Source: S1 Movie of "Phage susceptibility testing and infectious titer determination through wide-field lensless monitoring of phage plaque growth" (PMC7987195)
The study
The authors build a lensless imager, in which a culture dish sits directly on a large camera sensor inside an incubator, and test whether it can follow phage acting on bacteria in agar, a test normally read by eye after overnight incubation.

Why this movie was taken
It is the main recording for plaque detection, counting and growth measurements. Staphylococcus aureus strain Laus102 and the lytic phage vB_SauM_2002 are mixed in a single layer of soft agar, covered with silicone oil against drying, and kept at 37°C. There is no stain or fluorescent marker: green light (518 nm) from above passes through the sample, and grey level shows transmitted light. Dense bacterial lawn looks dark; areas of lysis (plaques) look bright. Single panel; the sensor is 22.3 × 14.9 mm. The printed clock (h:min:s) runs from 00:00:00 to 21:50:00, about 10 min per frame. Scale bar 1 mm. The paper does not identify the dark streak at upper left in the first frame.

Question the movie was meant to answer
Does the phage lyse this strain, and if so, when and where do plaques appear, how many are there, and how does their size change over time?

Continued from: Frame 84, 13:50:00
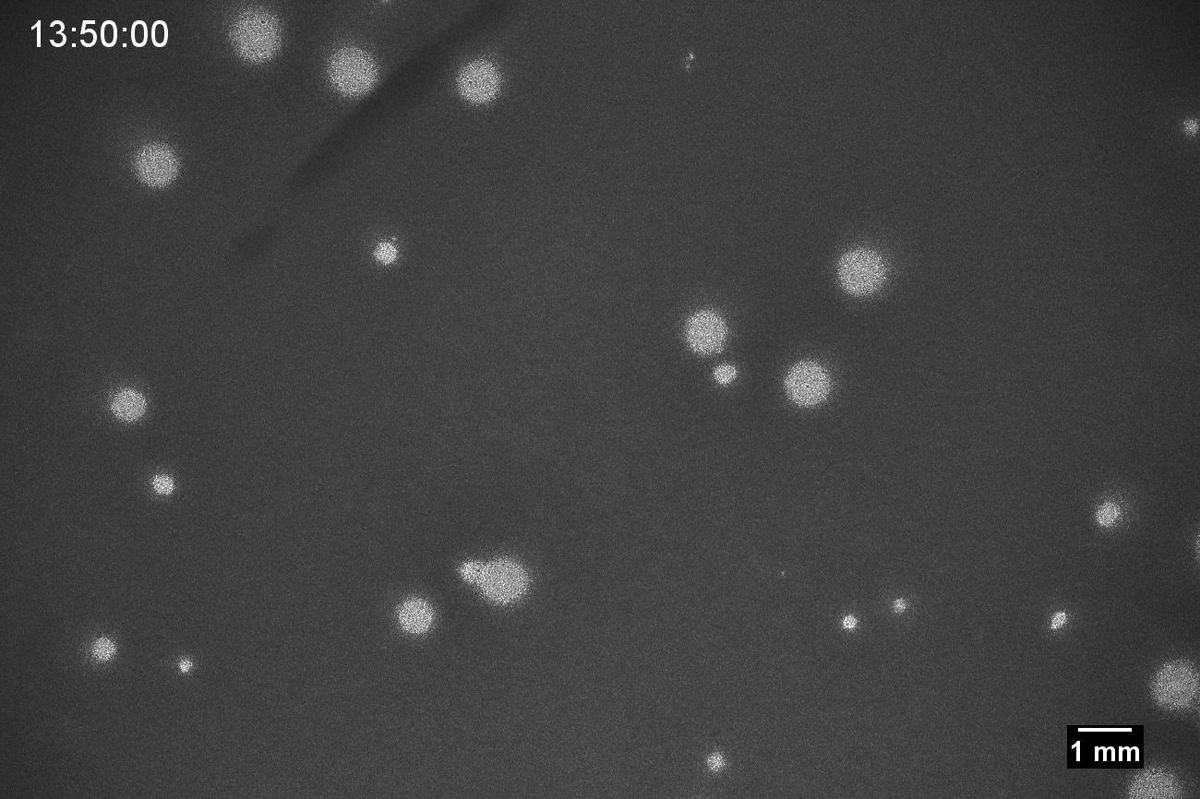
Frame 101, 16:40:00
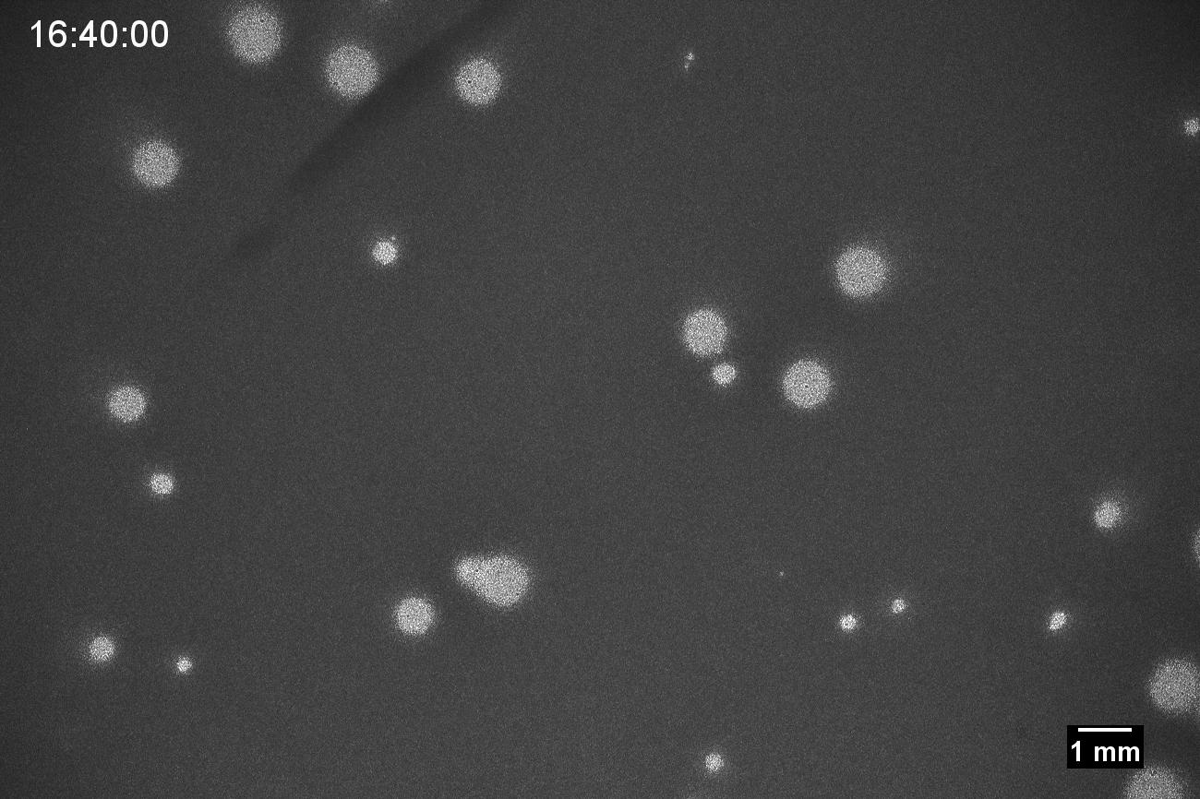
The phage's advance has almost stalled. The largest plaques widen by only about 0.05 mm in nearly three hours, to roughly 0.95 mm, so their edges move a little under 0.01 mm per hour, about a fifth of the early rate. The lawn's darkness is essentially steady, which fits staphylococci in stationary phase. Such cells have denser envelopes and fewer adsorption sites, which impairs infection (PMC11265418), so rim cells probably take up less phage and yield few progeny. The small residual widening could be slow lysis of cells infected earlier, or leaked endolysin.

The merged pair changes most: lysis fills the notch between the lobes, leaving a teardrop that a later reader might count as one founder. The other close pair keeps a thin lawn strip.

Small plaques barely widen, and no new centre appears, so the count has plateaued and final size partly preserves each plaque's head start. No plaque refills as a whole. However, dark points about 0.05 mm across now stand out inside at least three large plaques, and they gain contrast over hours. Resistant microcolonies could look like this, but transmission alone cannot tell them from clumps of unlysed cells or debris.

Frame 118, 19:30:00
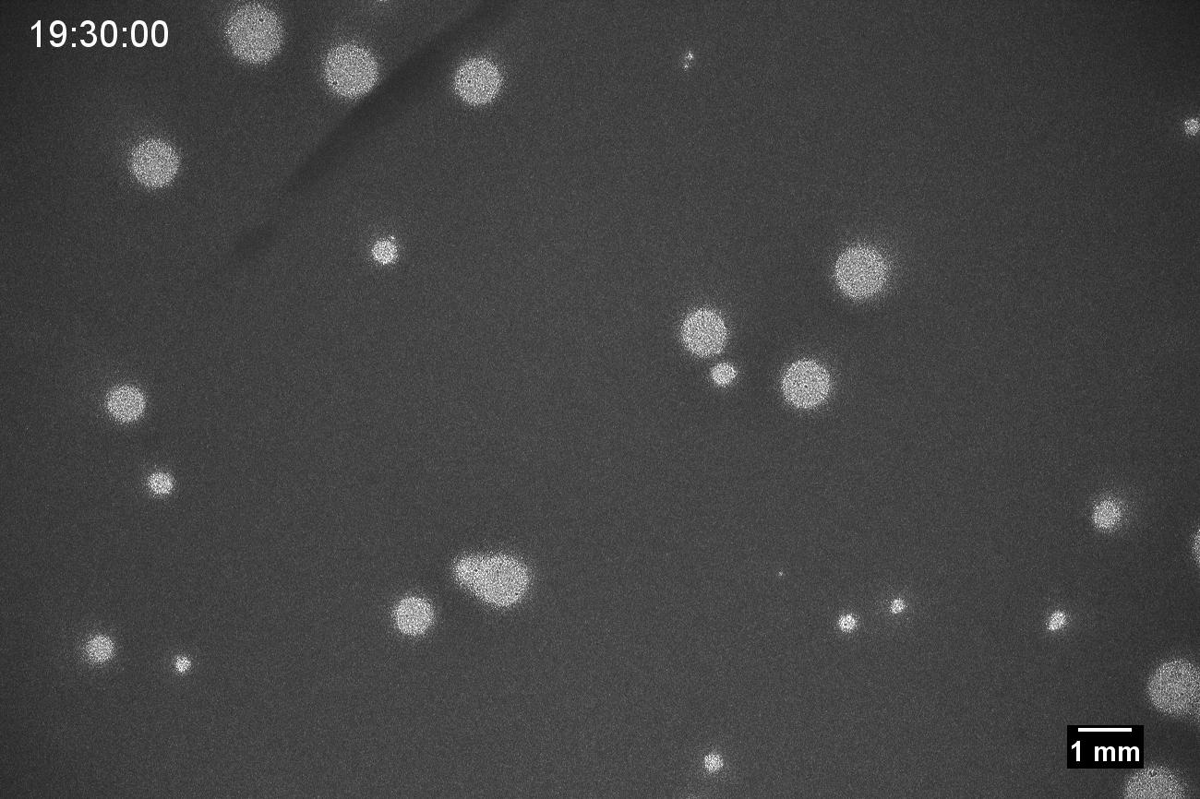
The contest between phage and host has settled into a slow creep. The largest plaques gain about 0.02-0.06 mm in nearly three hours, so their edges still move somewhat under 0.01 mm per hour, no slower than in the interval before, and smaller plaques gain a few hundredths of a millimetre too. Large and small plaques slowed together, so a lawn-wide change in the host probably sets the limit, rather than each plaque running out of phage. Many particles probably remain infectious inside the clearings but lack growing hosts; transmission alone cannot show this.

The lawn itself now begins to clear slightly: it transmits about 3% more light than at 16:40, in every plaque-free area. The plaque interiors stay equally bright, so a brighter lamp is unlikely. Staphylococci may be losing density or dying in stationary phase; in another strain a small fraction of stationary cells dies (PMC6057012). Leaked endolysin would be expected to act mainly near plaques, so it fits this even change less well.

The merged pair keeps its teardrop outline, while the other close pair is still separated by a sliver of lawn, evidence of how little lysis now occurs. No new centre appears, so the count holds at just under thirty. The dark points inside large plaques persist and strengthen slightly, but no plaque fills in.

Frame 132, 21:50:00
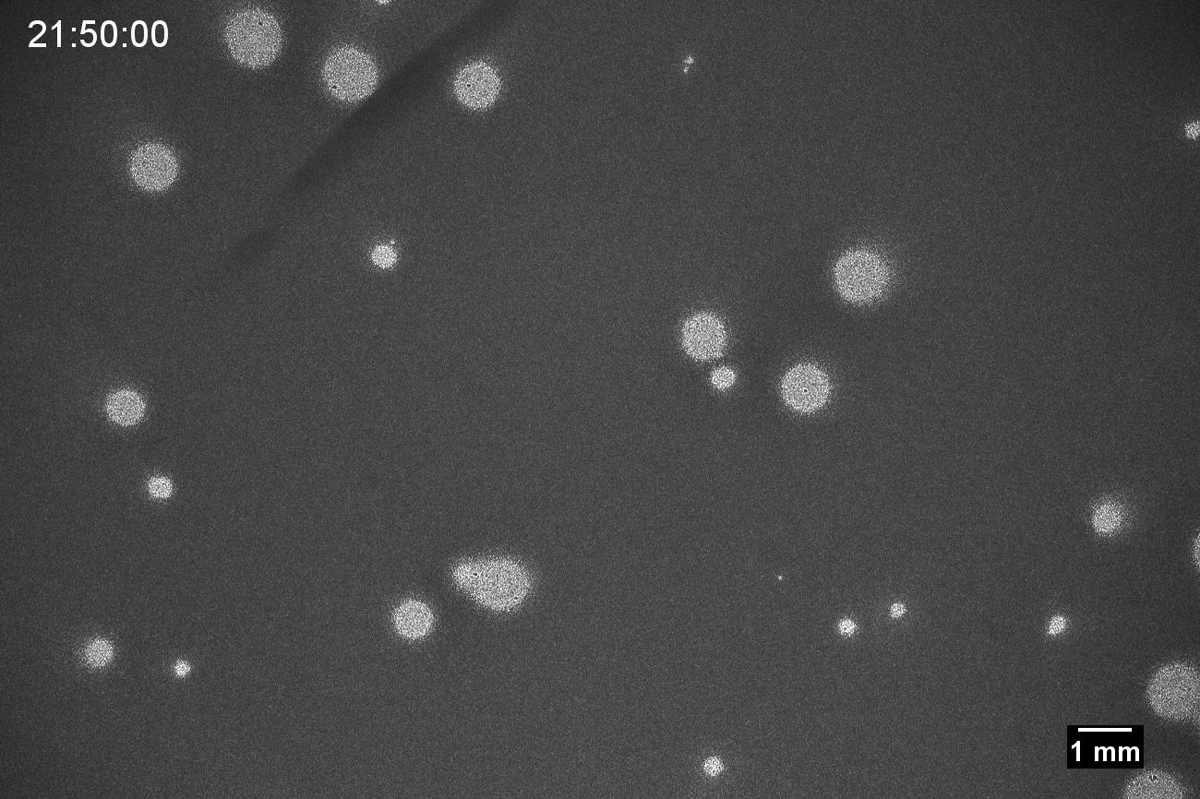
The system nears its end state: the phage gains almost nothing, while the lawn goes on thinning optically. The largest plaques stay at about 1 mm, their edges moving under 0.005 mm per hour, and small ones hold nearly the same size. The lawn transmits about another 3% more light, roughly 6-7% above its darkest level, although plaque interiors do not brighten. The staphylococci are therefore probably past their peak density, with some cells shrinking or lysing; changed scattering by the gel could contribute. All plaques, the streak and the dark points shift together at the end, so the dish moved relative to the sensor; the sliver of clearing at the upper edge was already in view and is no new founder.

The phage does lyse this strain: clearings appear from about 02:30, expand fastest in the first hours, slow sharply once the lawn stops darkening at about 11:00, and only creep after about 15:00. Counting the merged pair as two, I find roughly 27 to 30 centres, depending on edge-cut plaques, the double spot and the pinpoints.

No plaque refills, but the small dark points inside several large plaques are now at their strongest. They travel with the plaques, so they lie in the dish rather than on the sensor, and could be resistant colonies. The streak persists and moves with the dish, making brief condensation less likely.

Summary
*Staphylococcus aureus* and its phage compete in one gel: the bacteria divide into a light-scattering lawn, while each founding infection probably spreads by bursting a cell, diffusing a short way and infecting neighbours. For the first two hours, the gel darkens almost evenly and ever faster as the bacteria grow. The first pale spots appear at about 02:30, are tentative then, and are confirmed by steady widening by 03:40–05:20. Edges of the largest plaques advance 0.03–0.05 mm per hour at first and still about 0.03 up to 11:00. The lawn then stops darkening abruptly, and within the hour the advance slows, to 0.015–0.02 by 13:50 and under 0.01 after about 15:00, with the largest plaques ending near 1 mm. New centres keep appearing until about 10:00, and by 11:00 one small plaque joins its large neighbour, later forming a teardrop. From about 16:00 the lawn clears slightly, by 6–7% at the end. Plaques stay open to 21:50.

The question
Yes: clearings grow in a darkening lawn, so this strain is lysed. The movie answers this clearly, although without a phage-free control the link to this phage rests on the experimental design. Plaques are scattered across the field: the first few at 02:30, about a dozen at 03:40, twenty at 05:20, twenty-five at 08:10. At 21:50 I count roughly 27–30, counting the merged pair as two; edge-cut plaques, the double spot and the pinpoints make the total uncertain. The largest widen from about 0.2 mm at 02:30 to 0.4 at 05:20, 0.6 at 08:10, 0.8 at 11:00, 0.9 at 13:50 and 1 at the end. Titer is answered only partly, because the plated volume and dilution are not given.

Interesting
1. Large and small plaques slow together just as the lawn stops darkening at about 11:00. Host shutdown probably limits them, rather than each plaque running out of phage; most phages cannot sustain productive infection in stationary cells (PMC3176204). I am confident about the timing, less about the cause. Adding fresh medium, or varying nutrients and starting cell density, should shift the stall. Lawn enclosed by the central plaques also grows about 5% darker than lawn farther out, perhaps because survivors there share more nutrients.

2. Some centres appear hours late, including a tiny double spot at about 08:40, a pinpoint at about 10:00, and small satellites beside established plaques. They could be delayed adsorption, slow lysis, founders at unfavourable depth or, for the satellites, escaped progeny. Their lateness is clear; its cause is unknown. Picking and replating them would show whether lateness is inherited; depth-resolved imaging and two marked phages would test position and origin.

3. Dark points about 0.05 mm across appear inside at least three large plaques from about 10:00 onward and darken until the end. They were absent from the clear gel at the start, and in at least two plaques they move with the dish, so speckle or sensor dust is unlikely. They might be resistant microcolonies, but unlysed clumps or debris remain possible; confidence in the cause is low. Picking these cells and re-challenging them with phage would decide.

